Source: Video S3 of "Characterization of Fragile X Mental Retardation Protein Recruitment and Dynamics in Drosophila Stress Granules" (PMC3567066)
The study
The authors use cultured Drosophila Schneider cells and fly ovaries to study dFMRP, the fly version of the RNA-binding protein FMRP. They ask how it relates to stress granules, cytoplasmic bodies that form when cells are stressed, and what each part of the protein contributes. They made GFP-tagged dFMRP versions that each lack one domain.

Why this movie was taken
It is one of a set of live recordings of full-length and deleted versions. Here Schneider cells were transfected for 48 h with GFP-ΔKH, dFMRP lacking the KH RNA-binding domain (residues 226–335). Arsenite (0.5 mM), a chemical stressor, was added and imaging began immediately. Green is the GFP-ΔKH protein; no separate stress granule marker is shown. Single confocal fluorescence panel, one image every 3 min, printed clock 0 to 5221 s (about 87 min). No scale bar is visible. The construct is not labelled in the frames; it is taken from the caption and file order.

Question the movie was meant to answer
Does the distribution of GFP-ΔKH within the cells change during arsenite treatment, and if so, in which cells, how and when?

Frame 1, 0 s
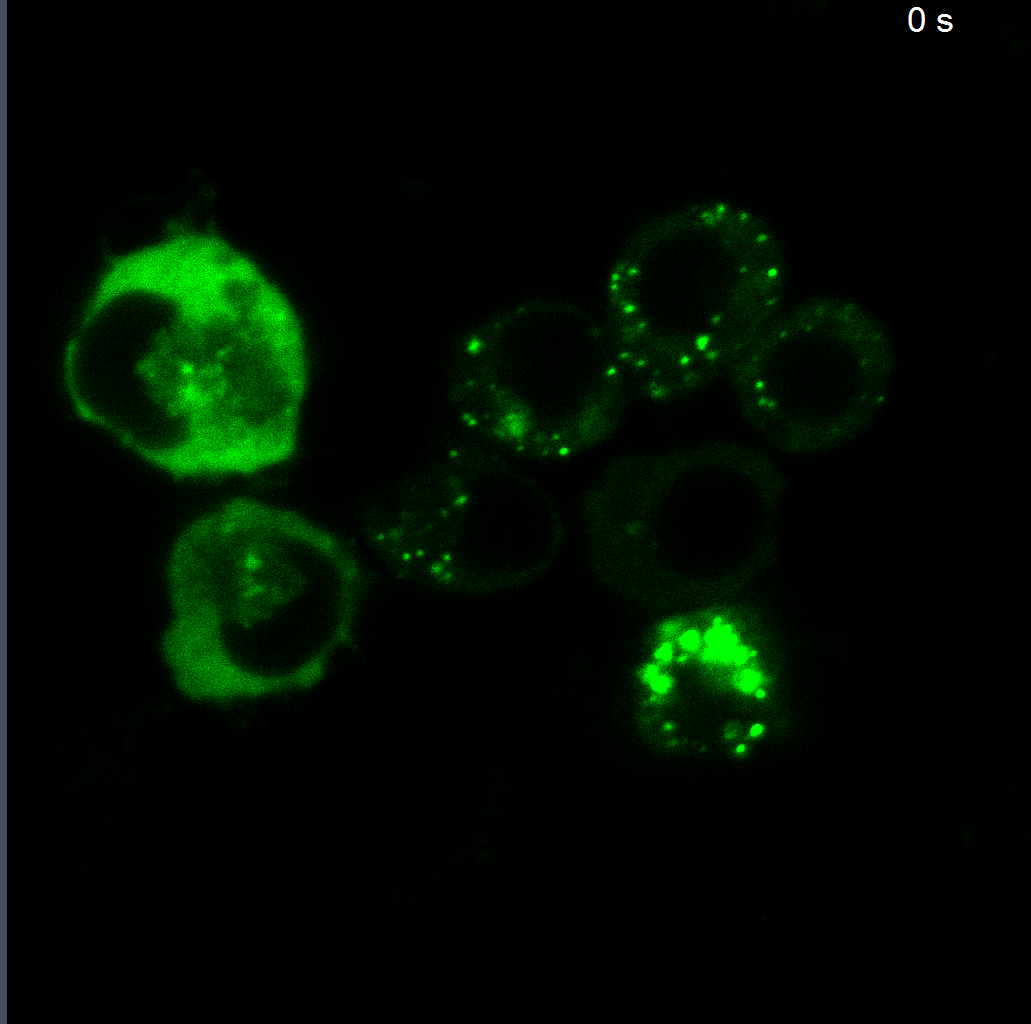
Each Schneider cell carries a transfected GFP-tagged dFMRP lacking its KH domains, one of the parts that grip RNA. Full-length FMRP normally travels with mRNAs, associates with ribosomes and restrains translation. In other work, arsenite causes oxidative stress and eIF2α phosphorylation, so initiation stalls, ribosomes run off, and the released mRNPs condense with RNA-binding proteins into stress granules. The movie asks whether dFMRP without KH domains still redistributes under that stress, perhaps through its remaining RNA-binding or protein-protein contacts.

At 0 s arsenite has only just been added, so this is close to the unstressed baseline, and the eight visible cells already differ. The two at the left hold abundant, largely diffuse cytoplasmic GFP-ΔKH around a dark compartment; a dimmer patch with a few brighter foci borders or lies within it, and whether that patch is nuclear is unclear. Four dimmer cells have small cytoplasmic puncta around a dark, probably nuclear, centre. One cell is faint and almost smooth, while another has packed much of its protein into large clumps.

Granules therefore probably predate the stress. They could be constitutive RNP bodies or overexpression-driven assemblies, but brightness alone does not predict them: the brightest cell is mostly diffuse. Without a marker, none can be called a stress granule.

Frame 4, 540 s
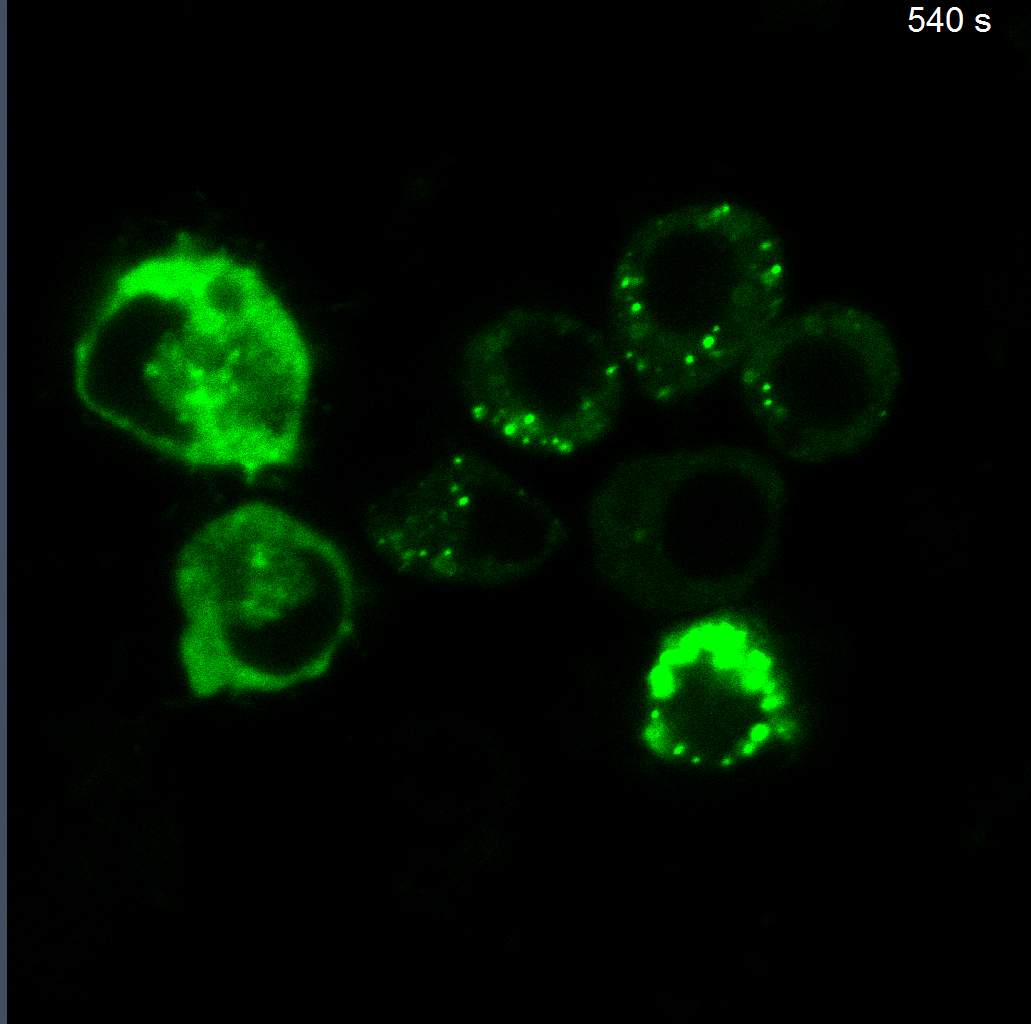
Nine minutes into arsenite, GFP-ΔKH has not moved wholesale into granules. Translation may already be slowing, but in other work visible stress granules often need longer to assemble. The faint cell is smooth apart from one small focus beside its nucleus, already dimly present at 0 s and most distinct at 180 s, and the four punctate cells show no clear gain in number of foci.

The clearest rearrangement is in the punctate cell nearest the centre of the group: between 180 and 360 s its scattered foci and hazy patch give way to compact foci along one side of the cytoplasm. Granules there may be clustering or fusing, but cell rotation or a focal shift could also explain it. In the heavily clumped cell, the aggregates now form a nearly continuous arc around the dark centre. They may be crowding together, but most of the change comes within the first 3 min as the whole cell brightens, so large bodies settling into focus could also do it.

The two diffuse cells have become slightly more mottled, and both have drawn in, each losing about 8% of its outline area, perhaps an early stress response. Their inner patches now look more continuous with the cytoplasm, which weakly favours a cytoplasmic origin.

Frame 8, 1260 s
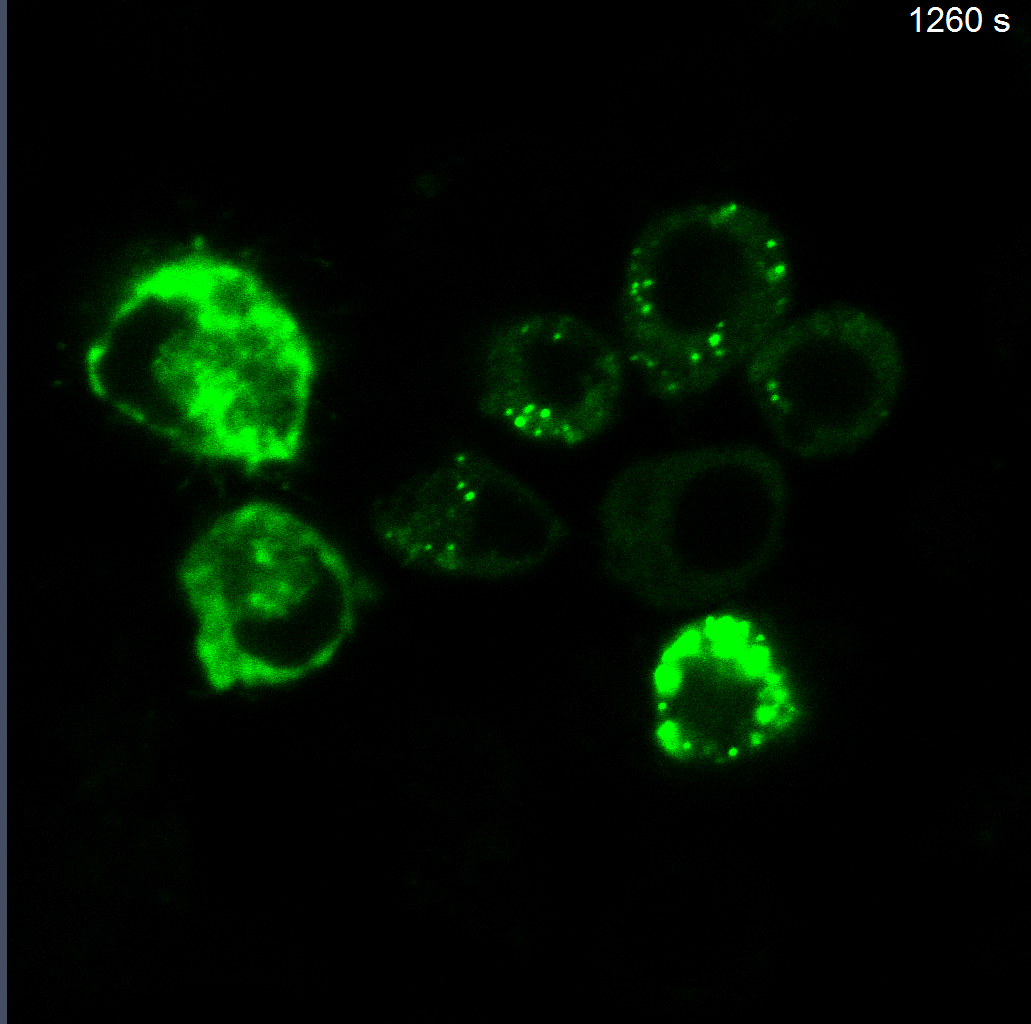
By 21 min the two cells with abundant, diffuse GFP-ΔKH are remodelling gradually: their cytoplasm coarsens into brighter patches and darker gaps, and the thin layer around the dark compartment becomes uneven and beaded. Arsenite may be starting to condense RNPs carrying the mutant, which would imply that contacts outside the KH domains suffice. The patches are irregular and still connected, however, so GFP-ΔKH may simply be squeezed between organelles or vacuoles as the cells contract.

The pre-existing granules mostly persist. Three punctate cells keep largely the same pattern of foci, suggesting stable assemblies. The most central one becomes smaller and rounder in section, and a few foci appear opposite its main cluster by 1260 s; new assembly, movement or a focal change could explain them. In the clumped cell, one small hazy patch becomes a compact body, by local coalescence or by rising into the focal plane. The faint cell's single focus goes the other way: it dims steadily and is lost by 1260 s, either dissolving or leaving the plane, and nothing replaces it. The response is therefore not uniform.

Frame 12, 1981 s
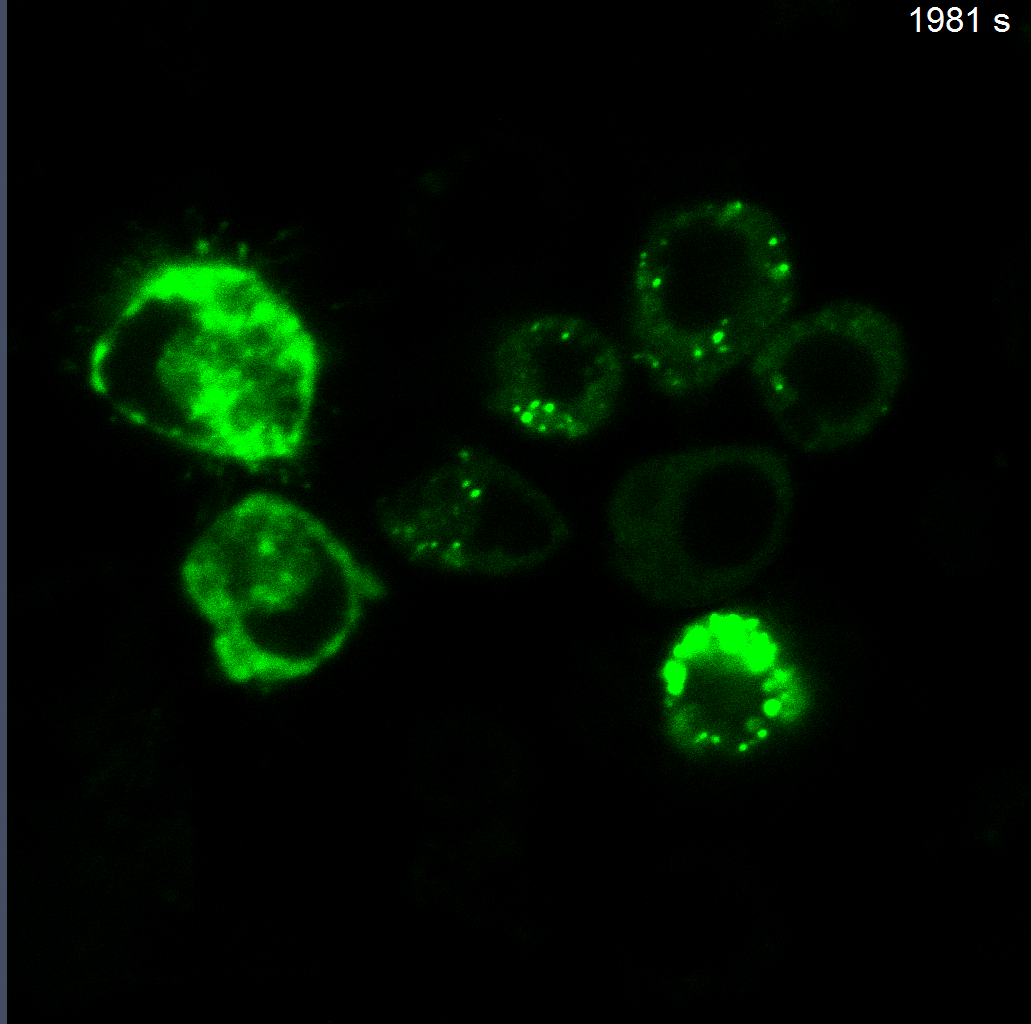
By 33 min of arsenite, GFP-ΔKH has still not gathered into a new set of granules. Arsenite-induced stress granules are often visible around this time in other work, yet the faint cell stays smooth and the four punctate cells keep nearly the same foci in the same arrangement. In the rightmost punctate cell, a close pair now appears as one main focus, so they may have fused or one may have left the focal plane. Such persistence suggests stable, slow-moving assemblies rather than recruitment from the diffuse pool.

The clumped cell is more dynamic. One large clump shrinks to a haze by 1621 s, more likely drifting out of focus than dissolving, while material on the opposite side rounds into a compact body, perhaps by coalescence.

The two diffuse cells mainly change shape: the brighter one shows more fine peripheral projections, possibly filopodia or retraction fibres, and its neighbour pinches on one side and extends a short process on the other. Their cytoplasmic protein remains patchy but connected, which favours cell remodelling over granule condensation.

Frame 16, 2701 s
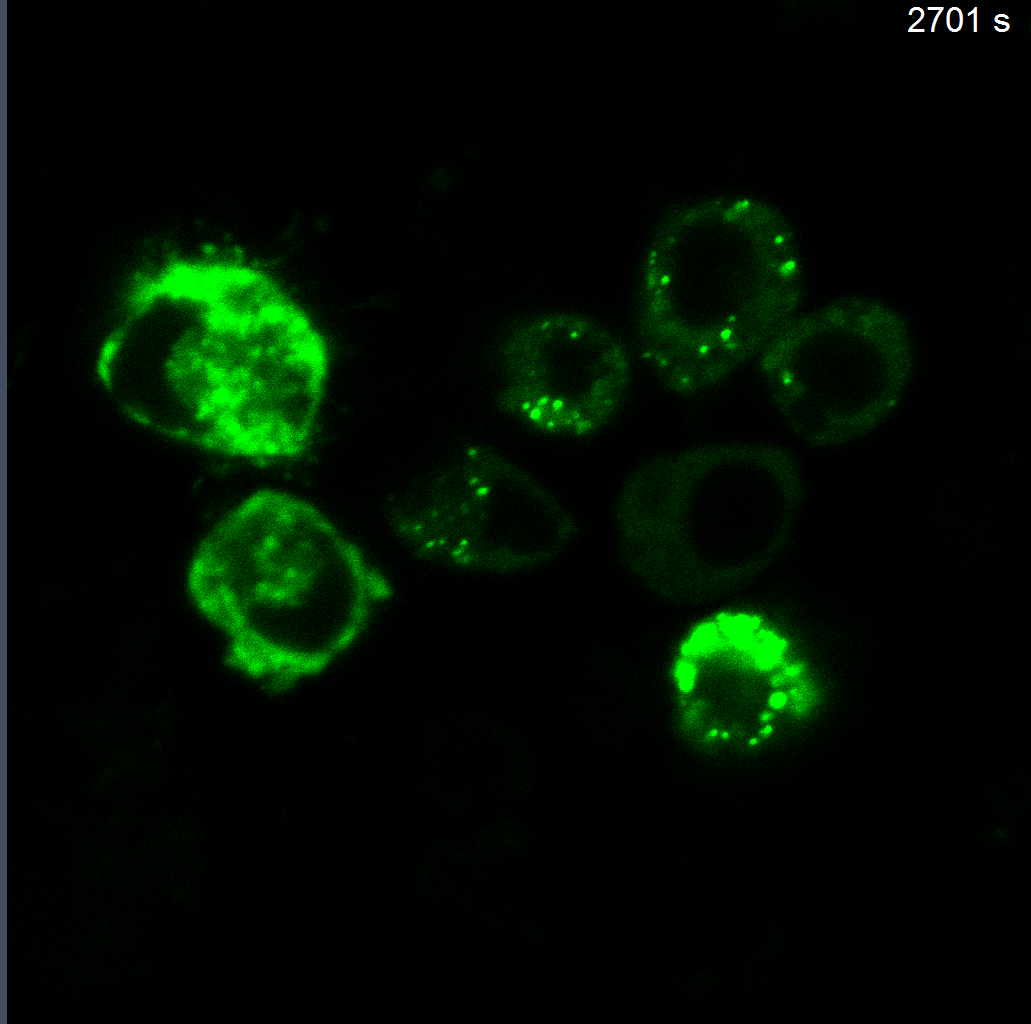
GFP-ΔKH still shows no broad shift into granules by 45 min, well into the period when arsenite often produces stress granules in other work. The faint cell remains smooth, and the four punctate cells keep their foci in nearly the same relative positions as the whole field drifts together. Those assemblies therefore appear stable and constrained, perhaps by size, crowding or anchoring. Their persistence does not exclude molecular exchange, which these images cannot measure.

The less bright diffuse cell is still remodelling its edge: the pinch beside its lower bulge gradually fills out, and its side process shortens into a blunt knob. Its cortex and cytoplasm are thus still mobile, although its protein remains a connected, patchy network. The brighter cell keeps its coarse cytoplasm and fine projections.

In the clumped cell, one hazy body lining the dark centre sharpens into a compact one, so that it and its neighbours form a short chain, while the haze further out stays diffuse. Local condensation could do this, but so could an existing body moving into focus, and the cell's neighbours show no matching response.

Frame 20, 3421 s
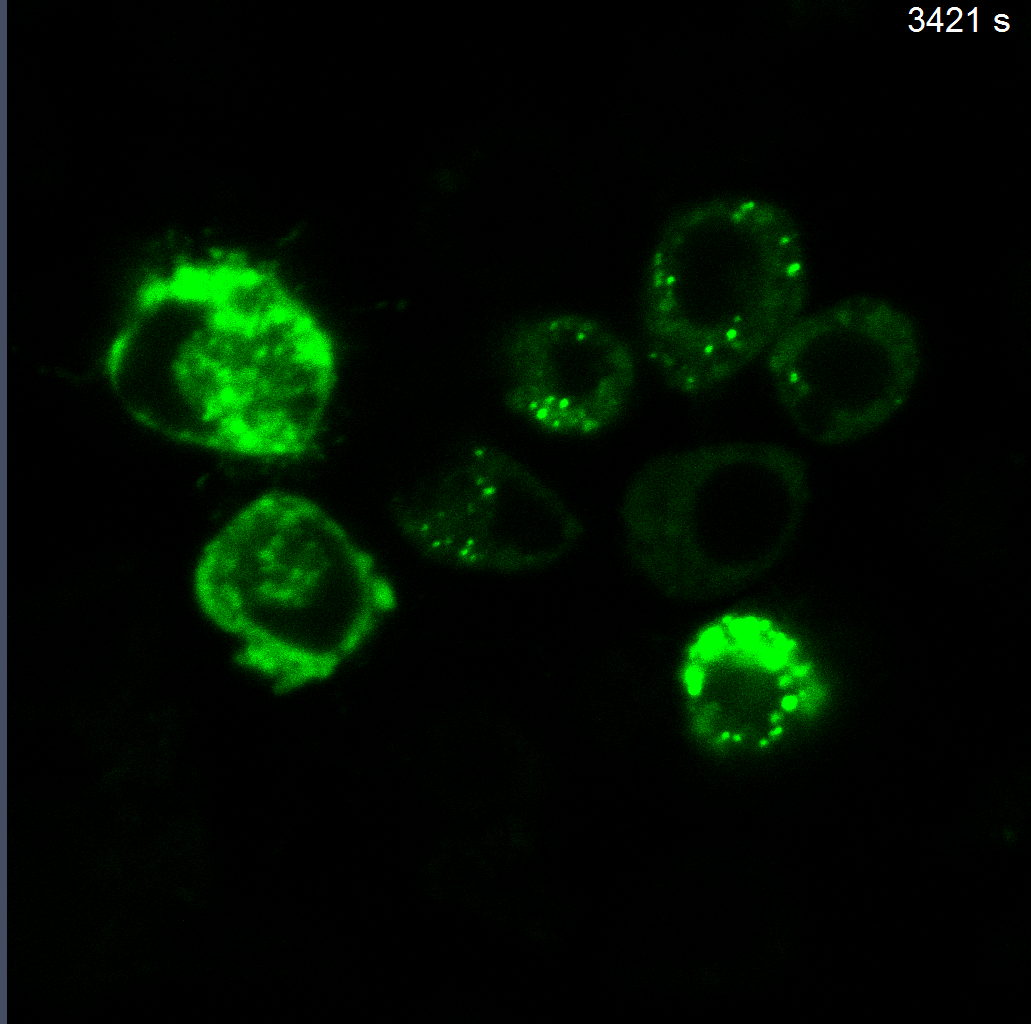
By 57 min of arsenite the system is nearly static: GFP-ΔKH neither condenses into new granules nor leaves the old ones. The faint cell is still smooth, and the punctate cells keep their foci in the same arrangement. In the most central one, a tight cluster of foci stays separate for the whole 12 min, so these bodies do not readily fuse; they may be gel-like, or held apart by cytoplasm or anchoring.

The clumped cell's newly visible compact bodies also persist without obvious growth, so whatever brought them into view has largely stopped.

Slow remodelling continues in the less bright diffuse cell. Its side knob becomes rounder, and the GFP-ΔKH in its inner patch shifts from a few lumps toward a finer, reticulated pattern. That is opposite to what progressive condensation would produce, and suggests protein shifting around internal compartments, though a small focal change could contribute. The brighter cell remains coarse but connected.

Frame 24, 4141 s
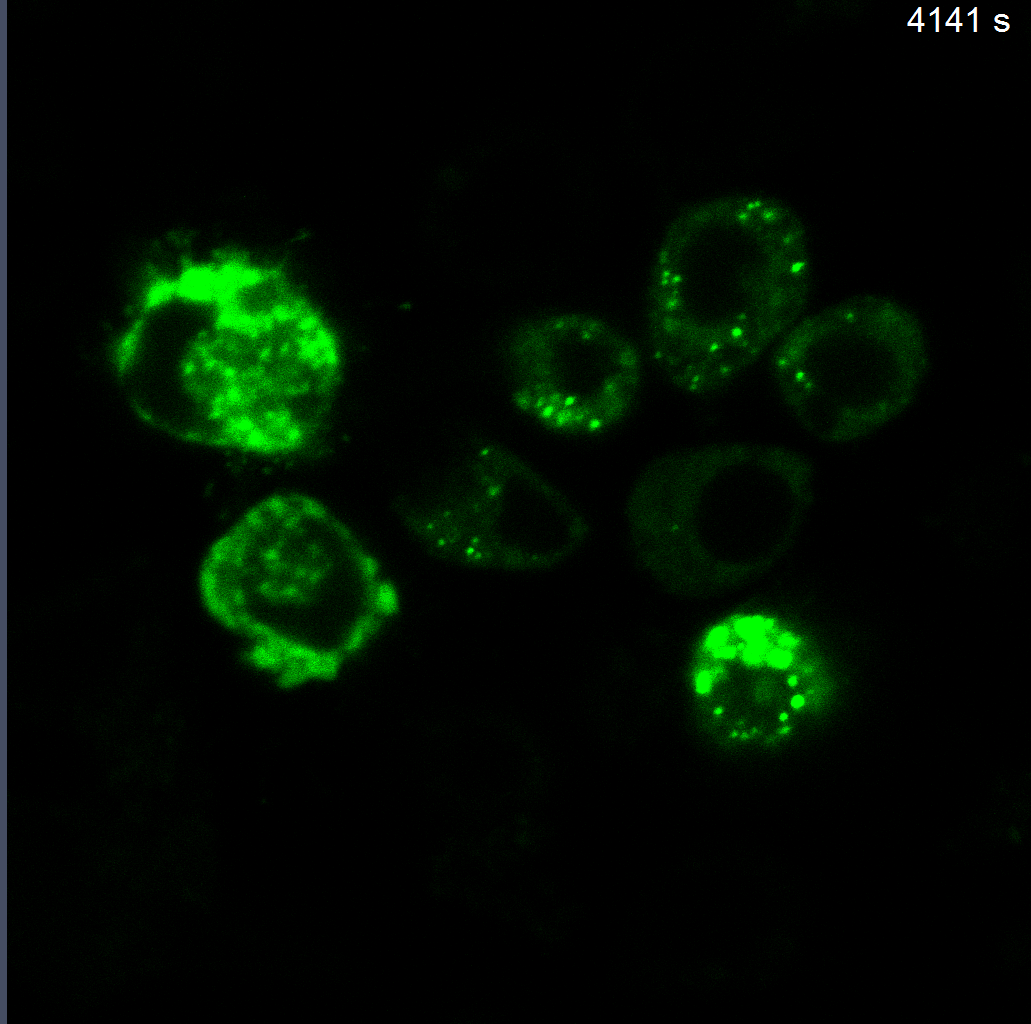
By 69 min of arsenite, GFP-ΔKH shows slightly more punctate signal in several cells, but most of the diffuse protein stays put. The faint cell again shows one small cytoplasmic focus, emerging around 3601–3781 s and clear by 4141 s. It lies in nearly the same place relative to the nucleus as the focus this cell had at the start and lost by 21 min, so it is probably the same body returning to the plane, although reassembly at that site is possible. The uppermost and rightmost punctate cells show several extra small foci, and the central one's cluster looks more crowded. Late, limited RNP assembly through contacts outside the KH domains could explain this.

A slight focal drift is at least as plausible, because other structures change in step. In the clumped cell, the merged mass separates into rounded bodies, more small ones line the dark centre, and a hazy patch appears within it. These aggregates were probably packed together rather than fused. In the brightest diffuse cell, the layer around the dark compartment thins, and a few compact foci begin to stand out from the haze of its inner patch, yet its cytoplasmic network remains connected. The less bright diffuse cell changes little, its rim only slightly lumpier.

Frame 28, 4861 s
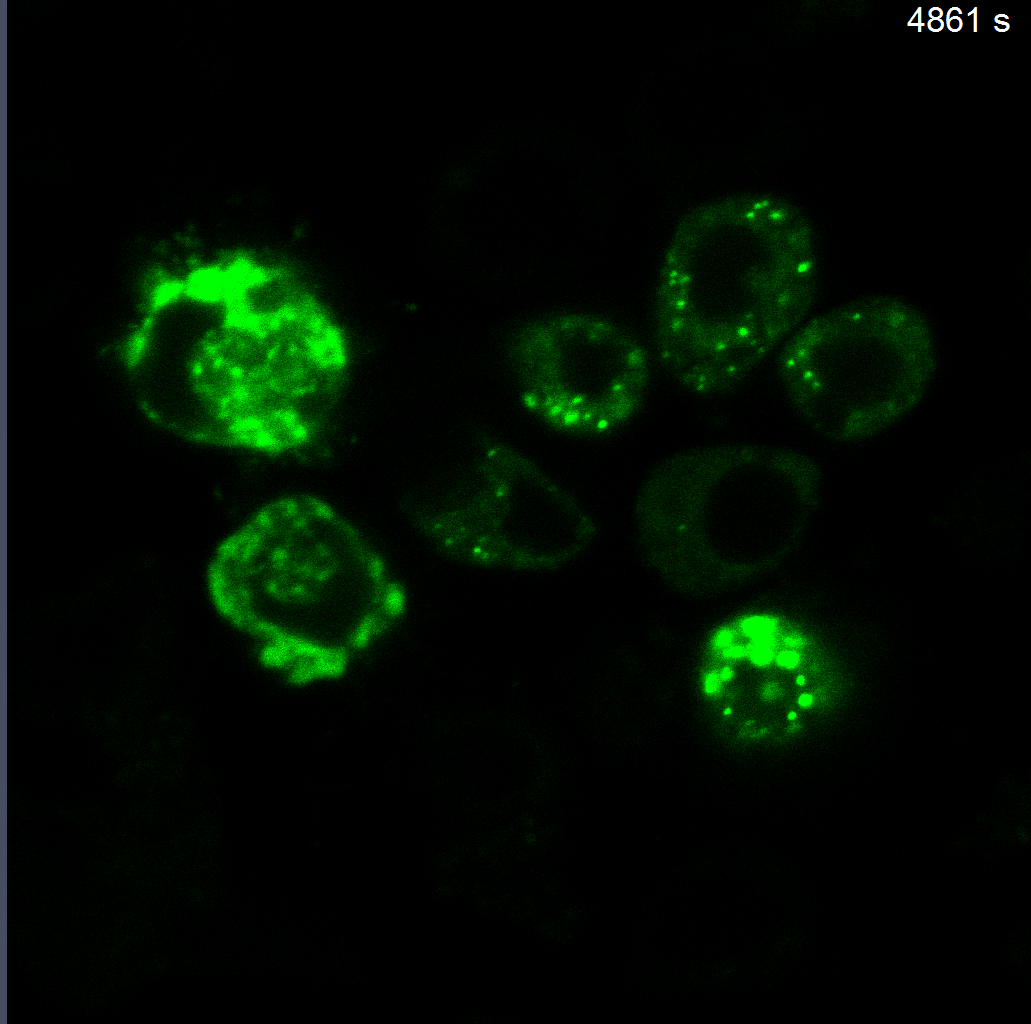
By 81 min of arsenite, GFP-ΔKH is still mostly where it was, but a small set of foci now stands out in the brightest diffuse cell. Three or four compact spots that were only hints in its inner patch become distinct by 4321 s and hold their places to 4861 s. This is the best candidate here for local condensation of the mutant, though the same spots could be bodies coming into focus, and most of this cell's protein stays in the connected network.

The nearly smooth cell keeps its single focus for the whole 12 min, so this is a lasting body rather than noise, but no other distinct focus joins it. The punctate cells keep their patterns; the rightmost shows a slightly clearer short row of foci, which limited assembly or focal drift could explain.

In the clumped cell, the large bodies separate a little further and the patch within the dark centre sharpens, while small bodies on the opposite side blur. These opposing changes favour a tilt or focal shift over growth or dissolution.

The less bright diffuse cell's rim and inner patch become lumpier, and the brightest cell's thin layer becomes more broken. Both probably reflect continued redistribution of cytoplasm around internal compartments, although slight local condensation remains possible.

